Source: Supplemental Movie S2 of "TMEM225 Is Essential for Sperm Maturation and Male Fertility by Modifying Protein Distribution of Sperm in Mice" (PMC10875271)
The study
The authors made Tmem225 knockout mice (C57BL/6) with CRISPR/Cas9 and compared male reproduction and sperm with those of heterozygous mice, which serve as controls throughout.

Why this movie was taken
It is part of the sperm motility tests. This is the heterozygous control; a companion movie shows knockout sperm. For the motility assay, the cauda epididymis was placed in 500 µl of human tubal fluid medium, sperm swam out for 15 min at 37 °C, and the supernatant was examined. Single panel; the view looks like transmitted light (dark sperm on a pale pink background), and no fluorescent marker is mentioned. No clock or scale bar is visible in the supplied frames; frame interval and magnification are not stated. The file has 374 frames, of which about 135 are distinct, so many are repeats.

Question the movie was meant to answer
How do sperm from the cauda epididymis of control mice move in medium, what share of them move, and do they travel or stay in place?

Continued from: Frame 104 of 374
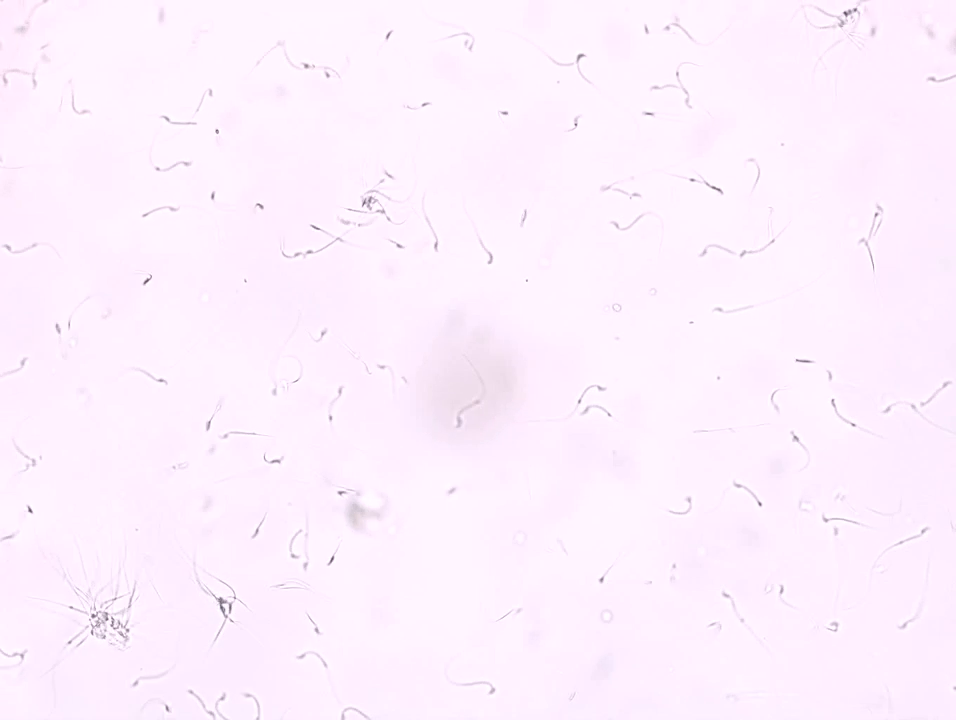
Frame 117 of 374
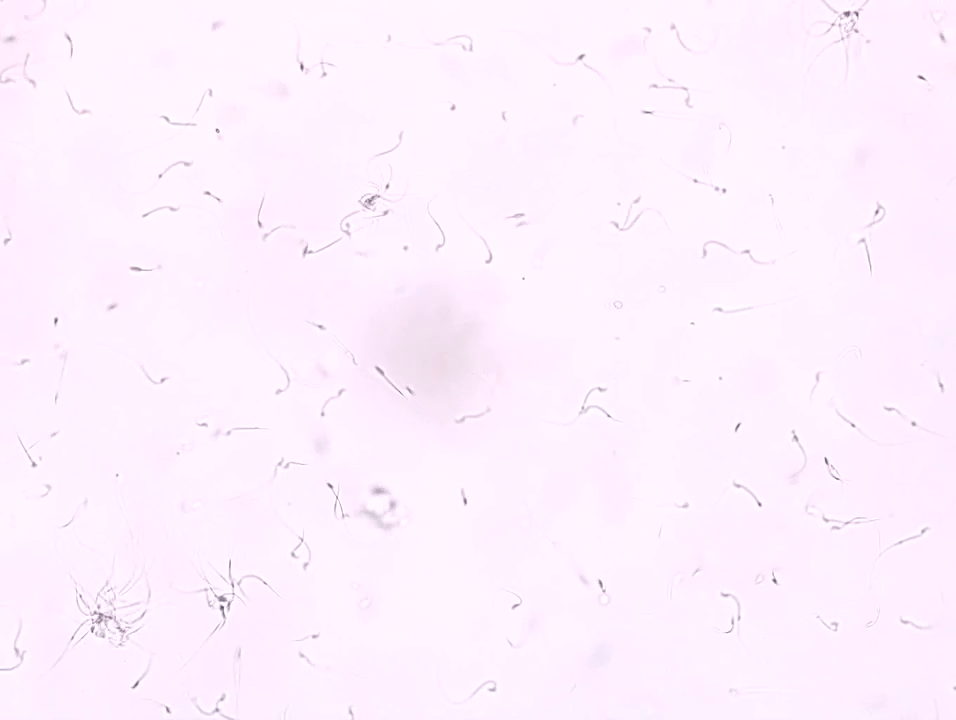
The held control sperm keep bending their axonemes. At the blur's former left edge, the tethered sperm keeps its head in place as its flagellum goes from upright to bowed and finally lies over to the right, so alternating dynein activity continues without travel. Farther left, another cell unwinds from a tight loop into a long arc about a held head.

Some sperm seen as short dark spots are also held, and probably not all are passing swimmers. To the blur's upper left, one stays put as a dot for several frames, then shows a straight flagellum, probably because its tail had pointed out of focus.

Beneath the small rosette, the sperm that had reached an attached neighbour moves away to the left, head first and tail trailing, so that contact was only a pause. Dark cells still come and go in open fluid. The small rosette jiggles with no net travel as its tails rearrange, although the blur drifts away up and left. This fits intermittent thrust or temporary adhesion better than shared flow.

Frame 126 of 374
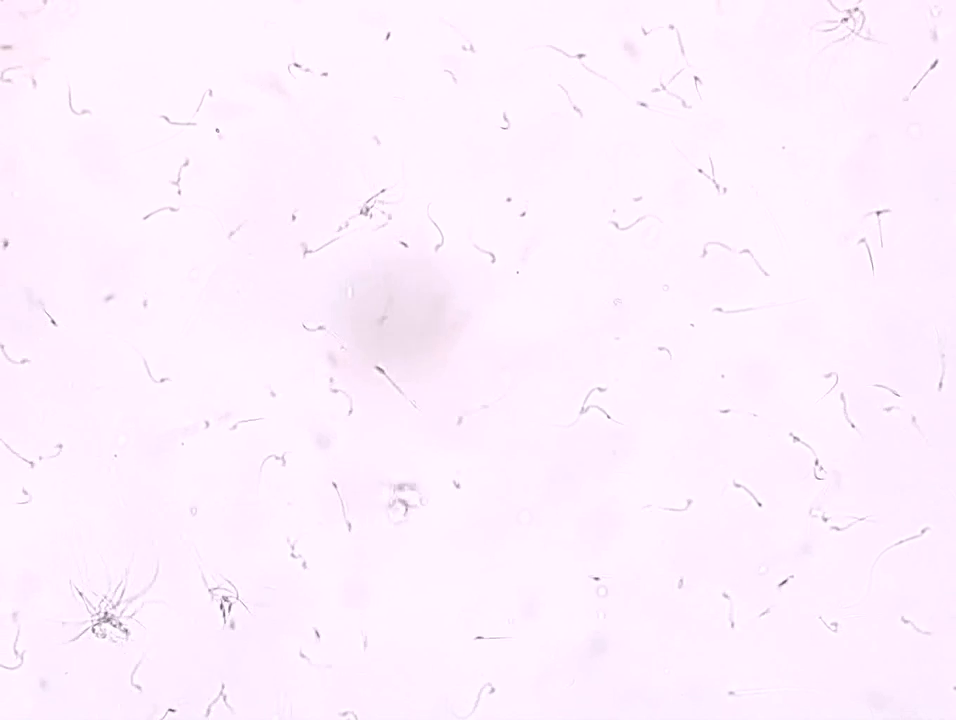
The tethered control sperm seem to roll as well as bend. Below the blur, one cell keeps its head end in place while its outline alternates: straight with a dark, narrow head, arched with a paler hook, straight, arched, and straight again. The flat, hooked mouse head looks dark edge-on and paler face-on, so the cell is probably rotating about its long axis, which turns its beat plane toward and away from the viewer. In other work, firm attachment stops mouse sperm rolling until they briefly let go (PMC4354980), so this cell is probably only loosely held. I would therefore qualify earlier notes: some straightening may be rolling rather than dynein switching sides.

Left of the blur, the long-arced cell shortens to a spot near its held head, supporting the idea that some dots are sperm with their tails out of view. Of the two cells beneath the small rosette, one continues left head first. The other moves off to the right and then stays at a new place while its tail rearranges, so it has probably detached and stuck again, if it is one cell. Dark free cells still come and go. The long-tailed cell right of mid-field and the mid-field pair stay unchanged, and the rosettes rearrange their tails with little travel.

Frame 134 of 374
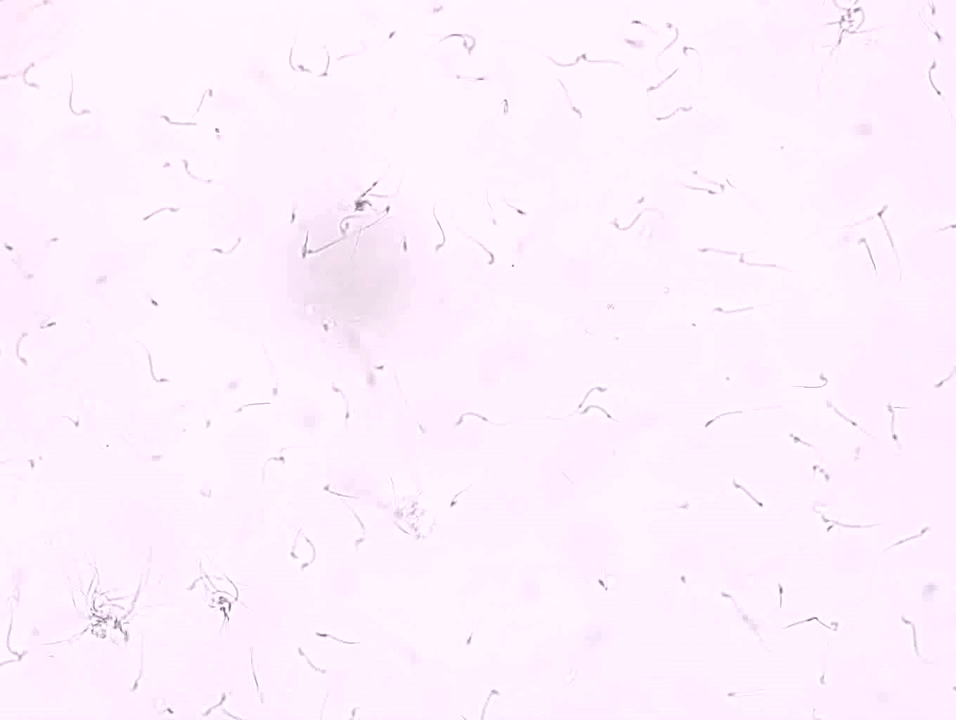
Several control sperm pivot in three dimensions about a held head, so a beating flagellum can vanish from view while the axoneme stays active. Below the dense blur, one cell keeps its head in place as it goes from straight, to arched with a pale hook, to a short dark spot. Rolling alone would not shorten it that much, so the tail is probably also tilting out of focus. Above the blur, a dot-like cell briefly shows a straight tail, then a hook, then is a dot again, which strengthens the idea that many dots are held sperm. Close to it, a short cell joined to the end of a long, straight sperm swings left, up, left and up again.

Free swimming continues: the straight cell near the lower centre leaves, and others appear in open fluid. The second blurred body, which has drifted in from the left, sharpens into a knot of sperm heads with the first thin tails beside it. It was therefore another agglutinated rosette, probably sinking toward the glass. The dense blur still goes up and left, so one shared current does not explain both. The other rosettes rearrange their tails with little travel, and the mid-field pair holds its shape.

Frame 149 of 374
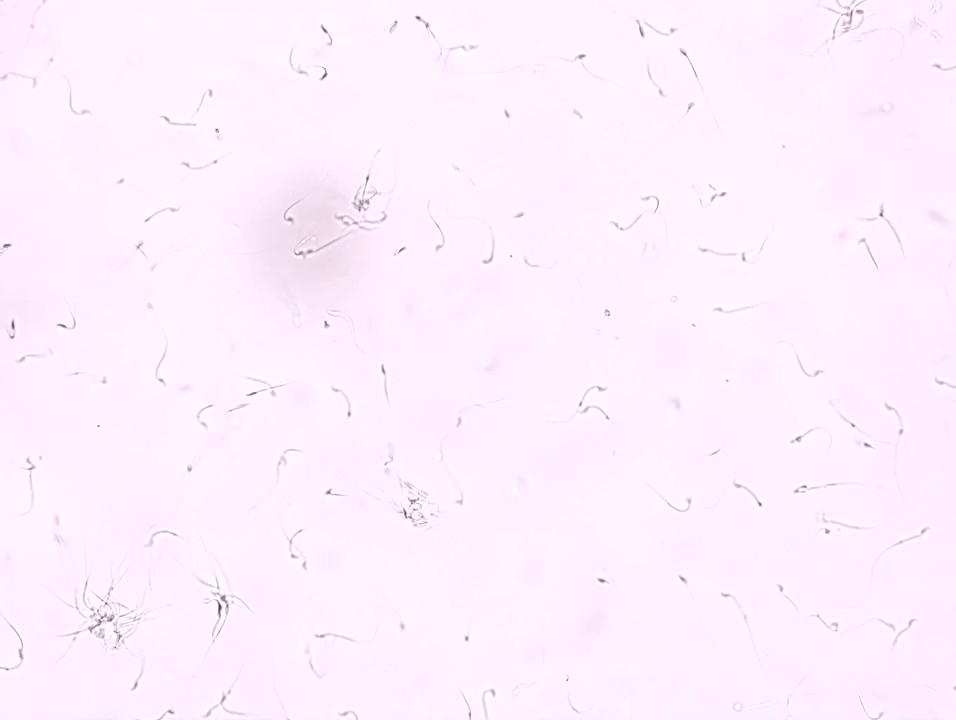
The control sperm keep their mix of held beaters and swimmers, and a new rosette has now settled among them. The cluster that was sharpening near the lower centre stops moving and shows heads packed together with tails flaring outward, so an already agglutinated group has probably landed on the glass and stuck.

More cells that looked like dots prove to have flagella. Below the dense blur, a dark head stays put throughout and finally shows a straight tail. At the blur's upper left, another goes from dot to upright tail to hook, as expected of a cell pivoting in and out of the focal plane. The current frame is sharper, though, and reveals long, thin principal pieces across the field, so I should qualify earlier notes: some missing tails were lost to image softness rather than tilt.

Beside the small rosette, a sperm keeps its head in place while its flagellum moves from leaning to upright to curved, consistent with continued axonemal bending. One straight sperm briefly crosses open fluid nearby, so free swimming persists. The small rosette itself scarcely travels. A nearby speck now drifts upward while the ring sinks slightly, so local currents differ from place to place. The mid-field pair still holds its shape.

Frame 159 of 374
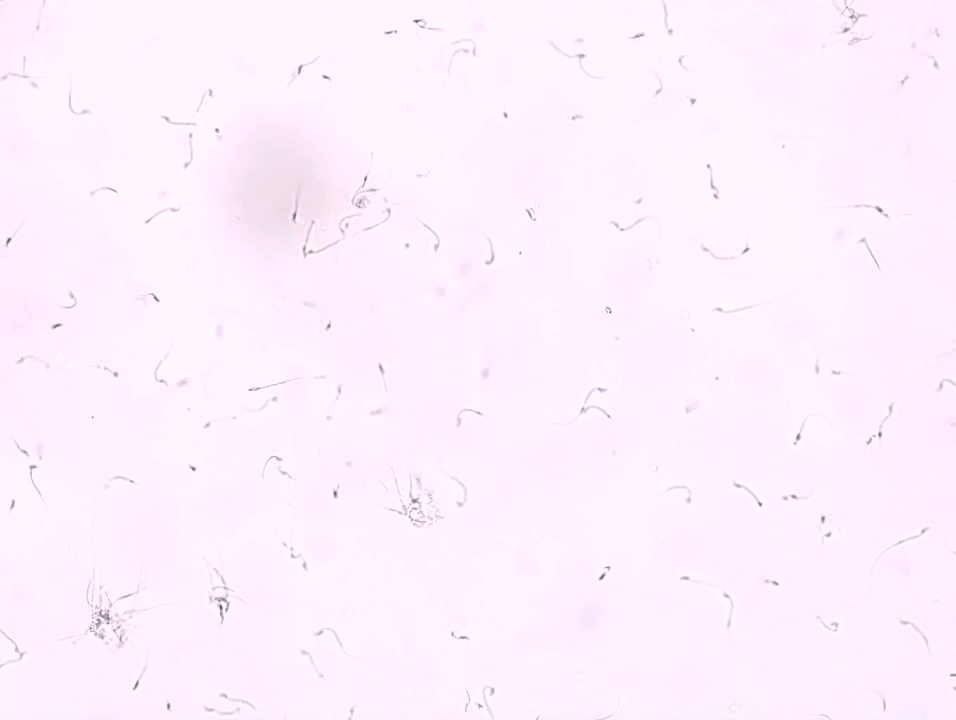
The control sperm keep beating about points of attachment, and one now shows the rolling proposed earlier. Below and left of the blur, its head stays put as the cell goes from a pale hook with a curved flagellum, to a narrow dark head with a straight tail, then back to a pale hook and bend. The head probably turns edge-on and face-on as the beat plane rotates.

The lower sperm of the upper-left trio lies bowed to the right, then swings upright late in the interval about its held head, while the two upper cells keep their shape. Two of the three are therefore still, and the third is a tethered beater. Inside the blur, another tethered sperm goes from hook to dark spot to straight tail, its head nearly fixed as the blur slides up and left, so it is probably attached to the glass.

A hooked sperm briefly appears in open upper mid-field fluid, probably a free swimmer. The mid-field pair stays unchanged. The newly settled rosette and the large lower ones hold position as their tails rearrange.

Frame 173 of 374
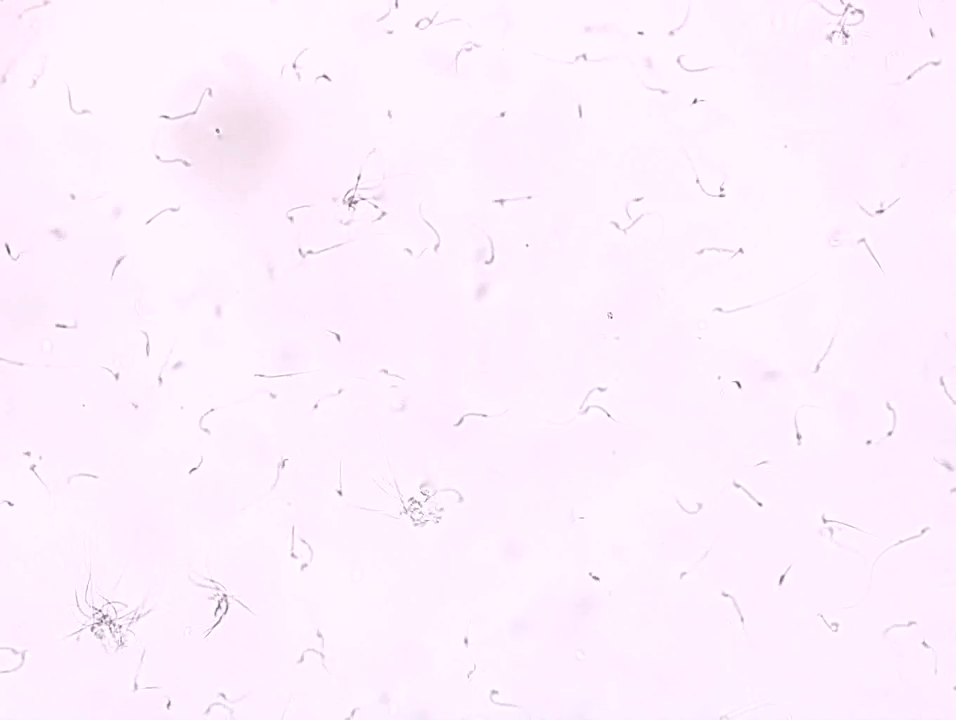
The control sperm keep working their axonemes while attached, and the departing blur now tests one attachment directly. The sperm that lay inside it is left in clearer fluid with its head almost where it was, while its flagellum goes from upright to extended right, out of view, extended right again, then short and hooked. Glass rather than the blurred body therefore probably holds it. Farther below, another sperm passes through long curve, dark spot, arch and short form with little net travel, as repeated bending, rolling and tilting would produce.

In the upper-left trio, the two upper members look fixed, while the lower sperm leans over and ends lying leftward, pivoting about its held head.

A straight sperm appears briefly in open fluid on the left, probably a swimmer. The small upper rosette shifts slightly left while the ring moves down a little, still against one uniform current. The mid-field pair holds its shape; the lower rosettes, including the recently settled one, rearrange their tails in place.

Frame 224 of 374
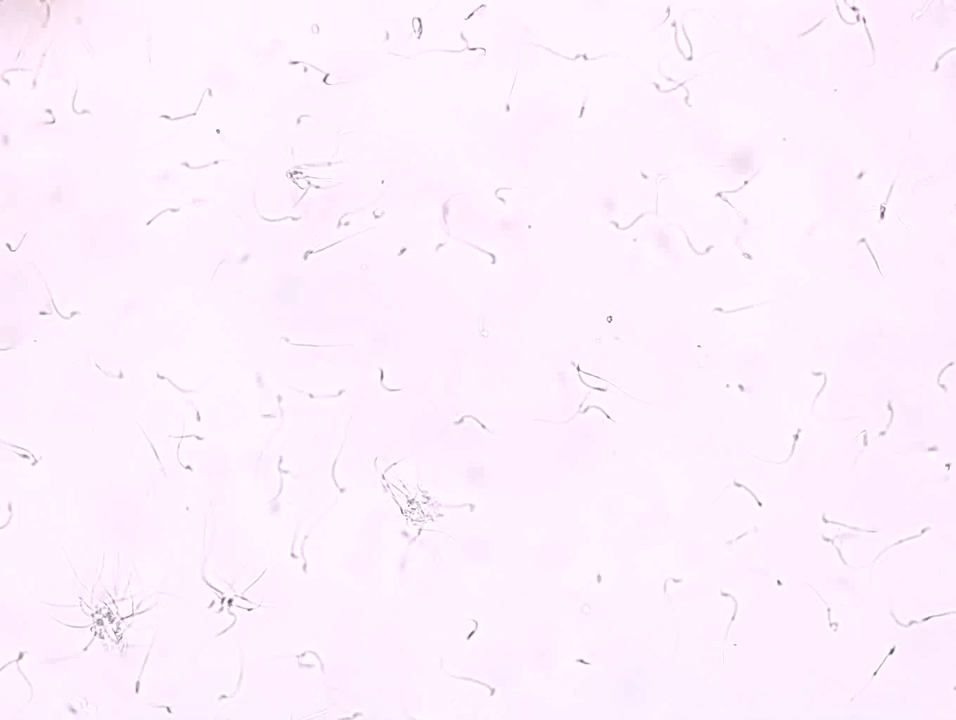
A straight control sperm left of mid-field now shows that displacement alone is not swimming. It slides steadily upward and somewhat rightward with its tail still extended, moving largely side-on and slightly tail first rather than head first. A beating cell would bend and advance along its axis, so this one is probably immotile, unattached and carried by local fluid. A fair motile share therefore needs tail bending, not just a change of place.

The lower sperm of the upper-left trio does the opposite: it swings from left of its held head, through downward, to full right, about a half-turn around one fixed point. The two upper cells keep their shape.

The small rosette holds at first, then moves up and left, and finally left, with its heads leading and tails trailing, as collective swimming would produce. The blur also goes up and left, but the sliding sperm closer below drifts right as the rosette goes left. Some upward current probably contributes, while the leftward run fits thrust better. The lower rosettes splay their tails but stay put.

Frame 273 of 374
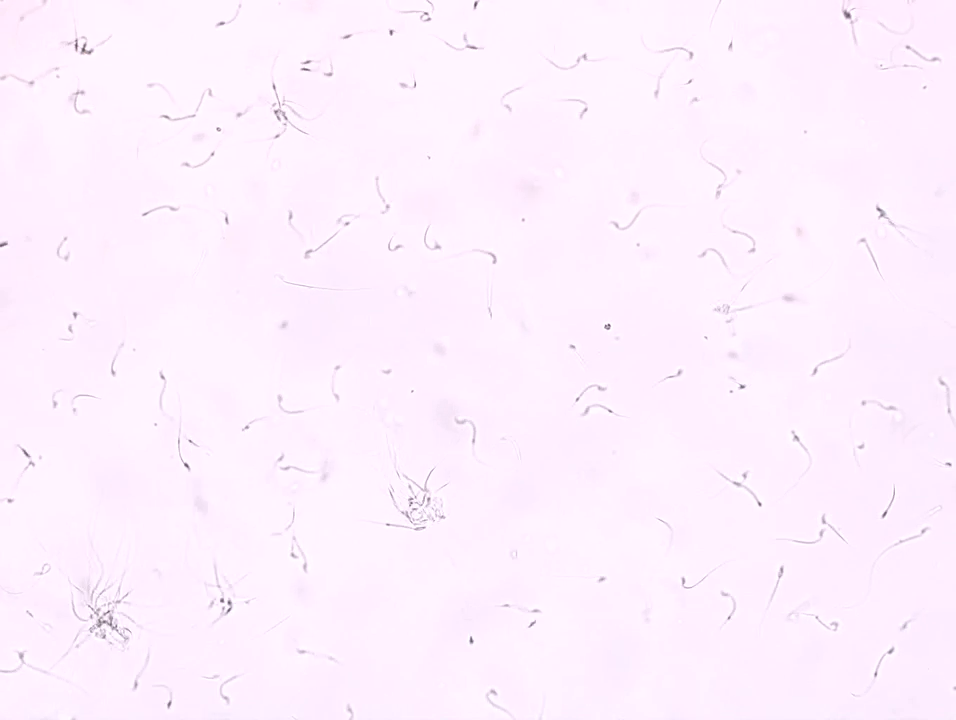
A local current now looks important in moving the small upper rosette. The cluster rises by almost the same distance as the straight sperm sliding below it, which still moves largely side-on and is faint or lost once, reappearing with a gently bowed tail. That bow could be passive. I should therefore soften the "collective swimming" reading at frame 224: shared flow probably explains much of this ascent. The current is not general, because a small speck toward mid-field hardly rises. The rosette's trailing tails end up radiating outward as it shifts slightly right, so changing thrust may add to the motion.

Two more clusters arrive. A small rosette enters at the upper left, moves right, and then stays put as its tails rearrange. On the right, an out-of-focus body descends and sharpens into a group of sperm beside a long-tailed attached cell, while a speck near its path barely moves. Neither follows the first rosette, so each may swim or lie in its own local flow.

Beneath the first rosette, one sperm keeps its head nearly fixed while its flagellum sweeps from leftward to downward and finally down-right, so its axoneme remains active. The angular cells farther left keep their shape. A straight sperm appears briefly in open fluid, probably a swimmer, and the large lower rosettes stay put while their tails rearrange.

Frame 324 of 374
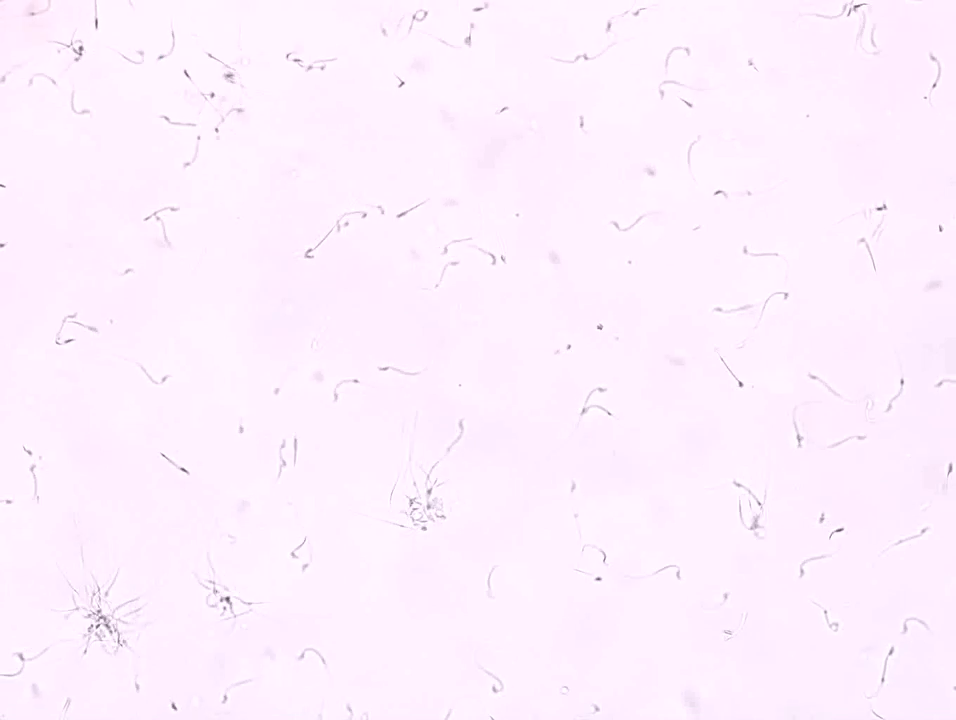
Control sperm clusters now travel in opposite directions, so one shared current cannot move them all. The small upper rosette keeps rising and drifting left. The loose cluster on the right descends past an attached sperm with its heads leading and tails trailing, covering about six head-plus-midpiece lengths. Combined flagellar thrust probably drives that descent, although local currents could differ. In other work, three mouse sperm joined at the head progressed faster than single cells (PMC4354980). The sliding straight sperm can no longer be identified at the end, so it stops being a gauge of flow. The second upper-left rosette stays put while its tails rearrange, as a held cluster would.

Below the first rosette, one sperm seems to swim head first to an arched cell and stop against it, its tail then swinging from rightward to downward. If it is one cell, this looks like a swimmer becoming attached. Farther down, a sperm holds its head as its tail swings from downward to up-left, so beating continues without travel. The large lower rosettes and the arched mid-field pair hold position.

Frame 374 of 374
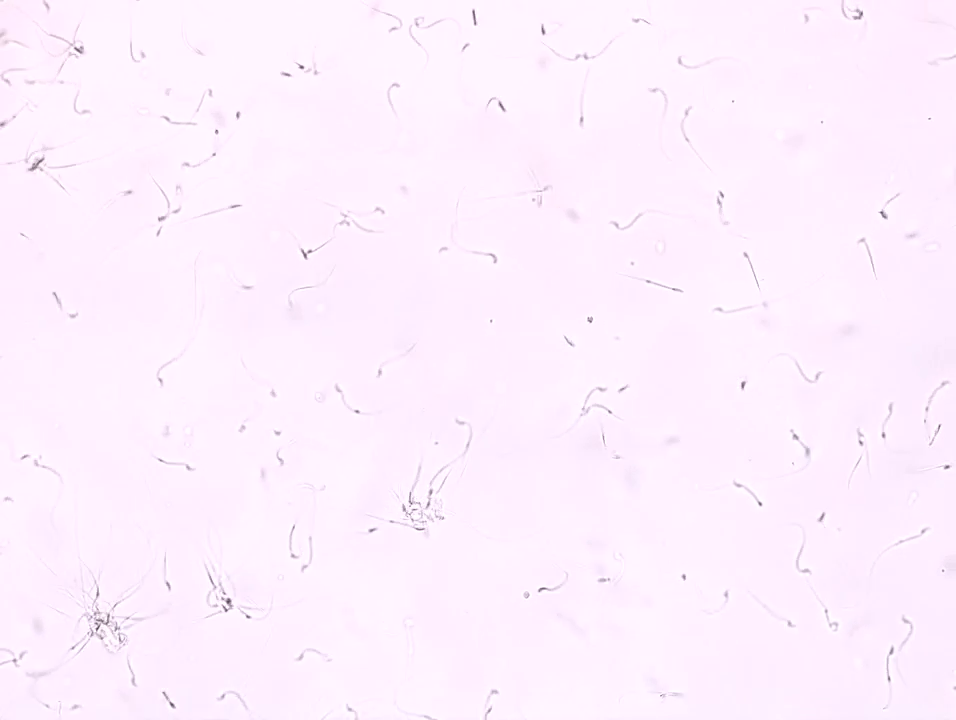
The small upper rosette now gives the strongest evidence for collective thrust. It turns from rising to descending and moves steadily left past attached sperm that hold their places, ending with its heads leading and several long tails trailing. The dark debris near mid-field moves only slightly, up and left, so a shared current explains this poorly, though local flow may contribute. I would therefore restore some weight to the collective swimming I softened at frame 273.

Left of mid-field, one sperm keeps its head fixed while its flagellum swings from up-left to up-right and finally shows a long principal piece, consistent with continued axonemal bending. Just above it, an angular group breaks into separate hooked cells, most of which leave, so those sperm were probably only loosely associated.

The loose cluster on the right is gone, but its attached neighbour stays. The lower rosettes rearrange their tails in place. Control motility thus remains mixed to the end: many sperm beat, some travel, and adhesion probably holds others back, leaving the exact motile share uncertain.

